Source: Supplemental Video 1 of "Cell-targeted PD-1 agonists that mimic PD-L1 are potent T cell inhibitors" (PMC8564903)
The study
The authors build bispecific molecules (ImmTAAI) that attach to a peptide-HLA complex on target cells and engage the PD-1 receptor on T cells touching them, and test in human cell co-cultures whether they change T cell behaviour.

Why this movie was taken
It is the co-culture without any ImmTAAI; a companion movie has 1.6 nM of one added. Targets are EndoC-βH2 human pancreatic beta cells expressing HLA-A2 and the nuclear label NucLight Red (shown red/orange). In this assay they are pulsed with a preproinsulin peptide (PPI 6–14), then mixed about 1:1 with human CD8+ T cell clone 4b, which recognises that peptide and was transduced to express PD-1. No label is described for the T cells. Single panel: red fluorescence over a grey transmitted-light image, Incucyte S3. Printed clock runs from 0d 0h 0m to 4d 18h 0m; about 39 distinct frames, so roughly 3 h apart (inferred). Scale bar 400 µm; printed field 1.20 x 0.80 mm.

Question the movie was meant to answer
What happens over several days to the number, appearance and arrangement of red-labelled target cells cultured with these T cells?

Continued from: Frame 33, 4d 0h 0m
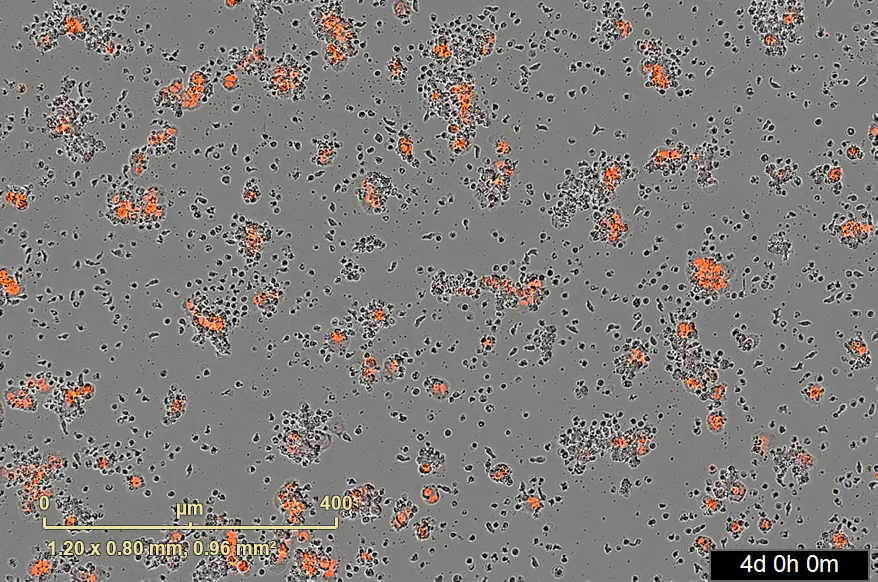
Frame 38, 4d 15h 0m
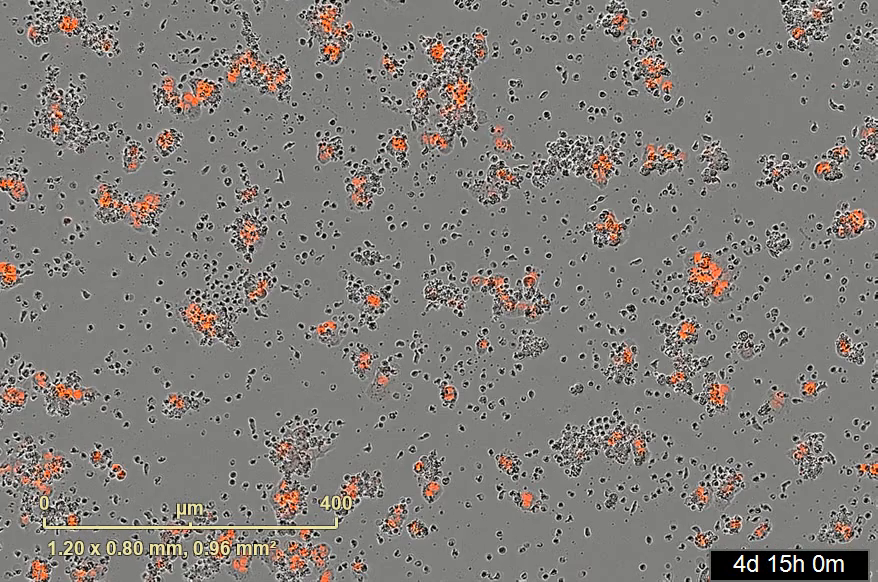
The beta cells keep gaining while they regroup: NucLight-positive area rises by about 17% over fifteen hours, and the number of separable labelled spots also climbs. The rise in both suggests some division or newly exposed nuclei as well as spreading. In the upper right, the lower labelled knot of a mixed mass pulls free by 6h and rounds into a compact, separate cluster, while its mostly unlabelled former partners stay around the other knot. The dim, granular group beside a bright target holds on through 9h, then parts by 12h, leaving labelled nuclei behind. Near the centre, the similar contact opens, closes and opens again. Passive jostling and T cell traction could both produce this turnover.

Targets are remodelled too: the central chain opens into a thin loop with patchier NucLight, which could mean stretching, less stacking or some loss. The compact ball at right becomes looser as its nuclei broaden and pale, thin cytoplasm extends around them, so it is probably spreading. At lower right, faint nuclei in smooth, pale bodies resemble thinly spread targets, although an occasional dying cell cannot be excluded.

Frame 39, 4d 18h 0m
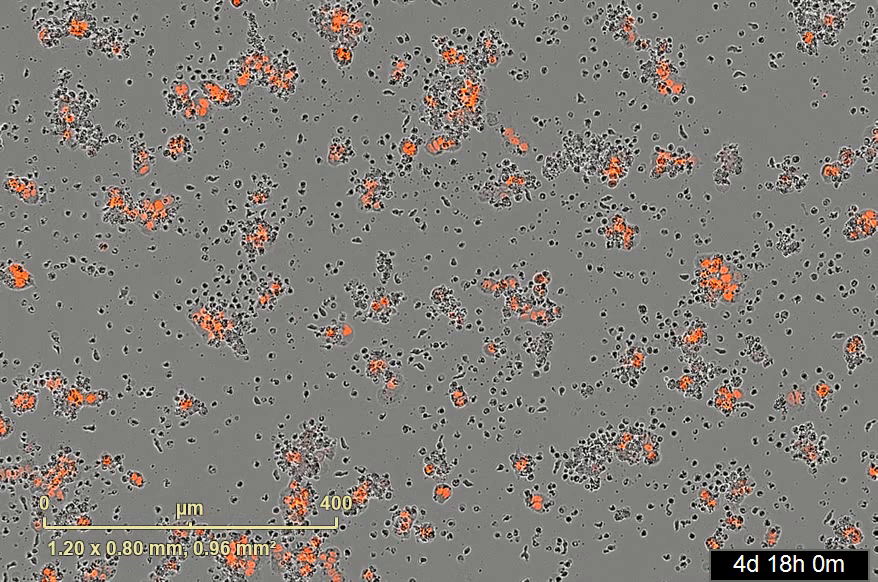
The co-culture ends with beta cells expanding beside the T cells rather than being cleared; NucLight-positive area rises a little further, to its highest since the first three hours. After a shared shift of the field is discounted, the upper-left mass has split into two labelled clumps, and unlabelled cells, probably T cells, remain on both. The ball at right holds many broad nuclei within a wide, pale margin, as a patch of spread cells would.

Left of centre, two adjacent labelled patches separate; one now sits in a smooth, pale body at its cluster's edge, while unlabelled cells surround the other. This is probably an exposed, flattened beta cell, though an injured, swollen one is possible. Below centre, another pale, granular body contains a labelled nucleus at one end and may also be a spread cell.

Over the whole movie, targets retracted and clustered within 3 h and labelled area fell to about 31% of its start by 1d 0h. It then slowly doubled, reaching about two thirds of the start. Waning peptide, induced PD-L1 or T cell exhaustion could explain why killing faded; spreading and division of survivors could explain the rise. NucLight area is not a cell count, and a persisting label does not prove viability.

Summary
Human beta cells present a preproinsulin peptide on HLA-A2, and clone 4b CD8+ T cells can recognise it, polarise and kill. Without ImmTAAI, PD-1 lacks its engineered brake, though PD-L1 made by the beta cells could still engage it. At 0 h the targets were numerous and dispersed, many of them flat, with unlabelled cells (probably T cells) already touching them. By 3 h most had rounded and joined mixed clusters, and NucLight-positive area had roughly halved. Clusters then merged and broke up while that area fell to about 31% of its starting value by 1d 0h, consistent with killing, although rounding and stacking contribute. From about 1d 6h the trend reversed: labelled area rose slowly and roughly doubled by 4d 18h, reaching about two thirds of the start. From the third day some survivors had broad, smooth nuclei in pale, thin cytoplasm, as re-spread cells do. Individual targets were still lost now and then.

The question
Largely answered for appearance and arrangement, partly for number. Targets changed from scattered, often flat cells to rounded cells in mixed clusters within 3 h. They became much sparser by 1d 0h but were not eliminated, then formed fewer, larger, brighter groups, some spreading again at their edges. Separable labelled spots fell from about 460 to about 140 by 1d 0h, stayed near 120 to 140 through day two, and reached about 180 at the end; stacked nuclei are undercounted, so these are not true counts. In the companion movie with 1.6 nM ImmTAAI, targets also retracted early, but labelled area fell only to about 63% of its start and ended at about 1.9 times it. That fits PD-1 engagement limiting the early loss, but it is one field each, and the companion began with about 1.6 times more labelled area. Without a death marker or T cell-free control, loss here cannot be assigned wholly to killing.

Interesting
1. The survivors recover from about 1d 6h. Spreading enlarges nuclei in view, and EndoC-βH2 cells double in about five days in ordinary culture (PMC4178124), so both spreading and division may contribute. I am confident of the rise, unsure of the share of each. Test with EdU, three-dimensional nuclear counts and a T cell-free control.

2. Free unlabelled cells are elongated about half the time at 1d 0h, but only about a fifth of the time by day four, and they become smaller. T cells may be losing activation, dying or dividing. I am fairly confident of the shape change, not its cause. Test with labelled T cells, a death dye, division tracking and fresh peptide or IL-2.

3. In the upper right, a cluster loses its label between 2d 9h and 2d 15h, and its granular remnant then repeatedly touches a bright target (about 3d 3h to 4d 9h) without that target losing label. The remnant is probably mostly dead target material with T cells on it, so this is poor evidence for T cells sparing targets. Weak killing could still reflect waning peptide or PD-L1, which interferon-γ raises on human beta cells (PMC5974126). Test by re-pulsing peptide, blocking PD-L1, and imaging calcium, caspase activity and labelled T cells every few minutes.

